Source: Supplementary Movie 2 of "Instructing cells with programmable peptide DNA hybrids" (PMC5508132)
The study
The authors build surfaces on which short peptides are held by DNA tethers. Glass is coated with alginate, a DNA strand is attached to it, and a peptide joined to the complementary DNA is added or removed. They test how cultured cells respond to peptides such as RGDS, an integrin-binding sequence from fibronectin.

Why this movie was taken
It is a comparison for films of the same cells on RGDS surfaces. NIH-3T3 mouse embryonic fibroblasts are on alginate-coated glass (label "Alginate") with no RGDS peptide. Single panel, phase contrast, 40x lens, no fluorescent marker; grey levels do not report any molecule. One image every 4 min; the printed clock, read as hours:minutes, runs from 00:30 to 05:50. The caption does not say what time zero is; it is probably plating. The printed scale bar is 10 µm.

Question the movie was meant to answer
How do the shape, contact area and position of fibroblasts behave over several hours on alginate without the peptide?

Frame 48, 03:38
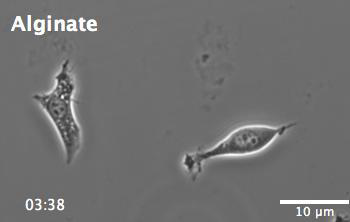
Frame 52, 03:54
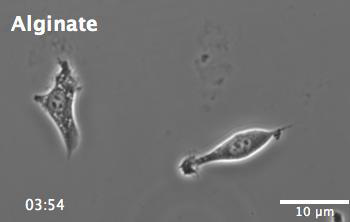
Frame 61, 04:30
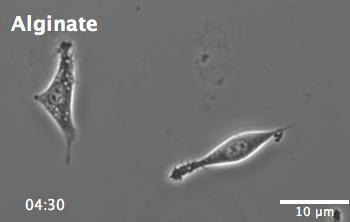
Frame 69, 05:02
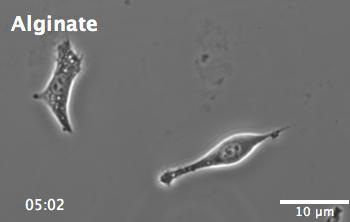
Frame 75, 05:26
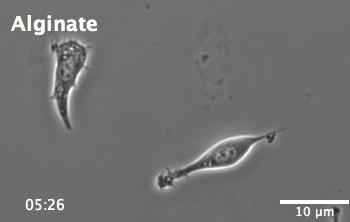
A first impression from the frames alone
The winning branch grows onto a pre-existing substrate patch, and the front stays there while the body catches up. Seen: a faint mottled patch lies ahead of the compact cell's upper arm from frame 1. The branch that becomes the front heads for it and reaches its area around 04:06-04:18. From about 04:06 to 05:26 the foremost margin stays at nearly the same level while the nucleus keeps advancing and the front widens. The notes use such patches only as fixed marks. Known: fibroblasts leave fibronectin and membrane behind, and adsorbed protein can support adhesion. Inference: the patch may be an old cell footprint or a coating defect that gives grip, or a ridge that blocks the front. Either would help explain branch choice and how these cells crawl on a coating without ligand. This is one cell and one encounter, and a second, similar patch is never contacted.

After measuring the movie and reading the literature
Cell branch crosses a faint mark, then pauses
In one cell, once, a crawling fibroblast's upper arm grew over a faint mark already on the surface and then held still for about 80 minutes while the rear let go and the body caught up; the film cannot say whether the mark had any part in it.

Did a faint mark on alginate help one arm of a fibroblast become its front, or hold it there? The film has one cell and one encounter, no stain and no comparable patch elsewhere, so cause cannot be told.

The mark is real. Averaged early frames show a mottled, cell-sized area ahead of the arm, running up to the label. It shares the small stage drift of the second patch, while the text does not move and the ring moves less.

The sequence is mostly as described. The upper arm crept at 9 px/h until about frame 35, then advanced at 25 and 45 px/h, fastest across the mottle. From frame 55 to 76 (04:06-05:30) its edge stayed within y 35-45. The label limits the view, but in frames 71-75 the edge is plainly below it. One correction: the nucleus did not keep advancing. It stood still in frames 57-66 and moved at about the time the tail jumped (y 162 to 131, frames 67-69); which came first is not resolved. The front then broadened, from about 7 to 33 px.

Extension, hold, abrupt tail release and body transport is the published description of fibroblast crawling, so no mark is needed. I tested whether such holds occur away from the patch, and the result is mixed. A detector that finds the known event also finds a leading-side hold in the spindle cell, which has no patch, and its tip once stood still for 48 minutes. But over 84 minutes it never fell below 4.4 px/h, and the other movies give little: 1 of 88 moving windows in four RGDS cells, and marginal holds in 2 of 4 alginate cells that hardly moved. I have therefore lowered the ordinary reading to about 60%.

For a helpful deposit stands the coincidence of speeding up at the lower end and stopping near the visible top. Against it: the arm lay beside the lower end for about an hour while still slow, the tip followed the strand no better than a straight line, and the front widened to the right, where mottle fades. Ground vacated by both cells is smooth, so crawling here did not make such a mark; a detached cell's footprint remains possible. The authors see fibronectin on alginate at 24 h, and deposits steer MDCK cells elsewhere.

The paper does not mention this. Imaging the surface before plating, staining afterwards, and scoring many branches on and off marks would decide it.

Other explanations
1) Adhesive deposit (old footprint, matrix, adsorbed protein) helped branch choice or anchored the front. About 20%. For: specimen-fixed, cell-sized; the right fork near it won and sped up; the only full 84-min standstill is there; fibronectin fibrils on alginate at 24 h in the paper; footprints favour adhesion elsewhere. Against: the arm was already at y about 95 beside the mottle's lower end from about frame 20 and stayed slow until 36; the tip followed the darkest strand no better than a vertical line (3.9 v 2.8 px); widening went right, where mottle fades, not onto the left lobe.
2) Ridge or barrier stopping the front. About 7%. Against: the tip crossed visible mottle at its top speed. An edge under the label is not excluded.
3) Hold produced by the label. About 3% as the full explanation; the edge is visible below it in frames 71-75.
4) Unresolved, including a mark at another depth. About 10%.
What the patch is stays unknown. Ground vacated by both cells is smooth (texture 0.33-0.48, bare 0.25-0.65, patch B 3.3), so crawling here did not leave such mottle (2 of 2 cells). A detached cell's footprint, coating defect or dried residue is not excluded.

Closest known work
Nearest, PMC8257581 (opened by passages): MDCK cells on fibronectin micropatterns leave long-lived fibronectin and laminin footprints that steer later movement and ease adhesion. Same: prior deposit favours movement. Differs: epithelial cells, adhesive patterns, stained and replicated; here the patch is unidentified, n = 1. Left as new: at most a possible case with fibroblast branch choice on alginate, untested.
PMC10431708 (opened by passages): cancer-associated fibroblasts leave β5-integrin membrane tracks to which cancer cells adhere. Differs: tubular tracks, other follower cell, perturbation tests.
PMC10881163 (opened by passages): states that fibroblasts migrate discontinuously with abrupt tail retraction. Same: the sequence. Differs: the work is on keratinocytes and Cdc42.
PMC7463699 (not opened, listing): nucleus and dry-mass placement in spreading fibroblasts.

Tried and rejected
Withdrawn from my first report: near-zero spindle windows of -3.0 and 2.0 px/h came from mask outliers at frames 65, 66 and 74; cleaned 22-frame minimum is 4.4 px/h. Also withdrawn as support: arms lasting hours on RGDS, because measured holds with body advance are nearly absent there.
Dirt fixed to the camera: rejected. Repeated frames: none. Label as sole cause of hold: rejected for frames 71-75. Strand-following: no better than a straight line. Mask overlap with patch (0.81-0.97) not used: the mask fills 68% of its box and label ringing contaminates it. Failed drift tracks on right-hand debris and late ring, and patch A after frame 36, not used. Diagonal and rearward detections in a check not counted.

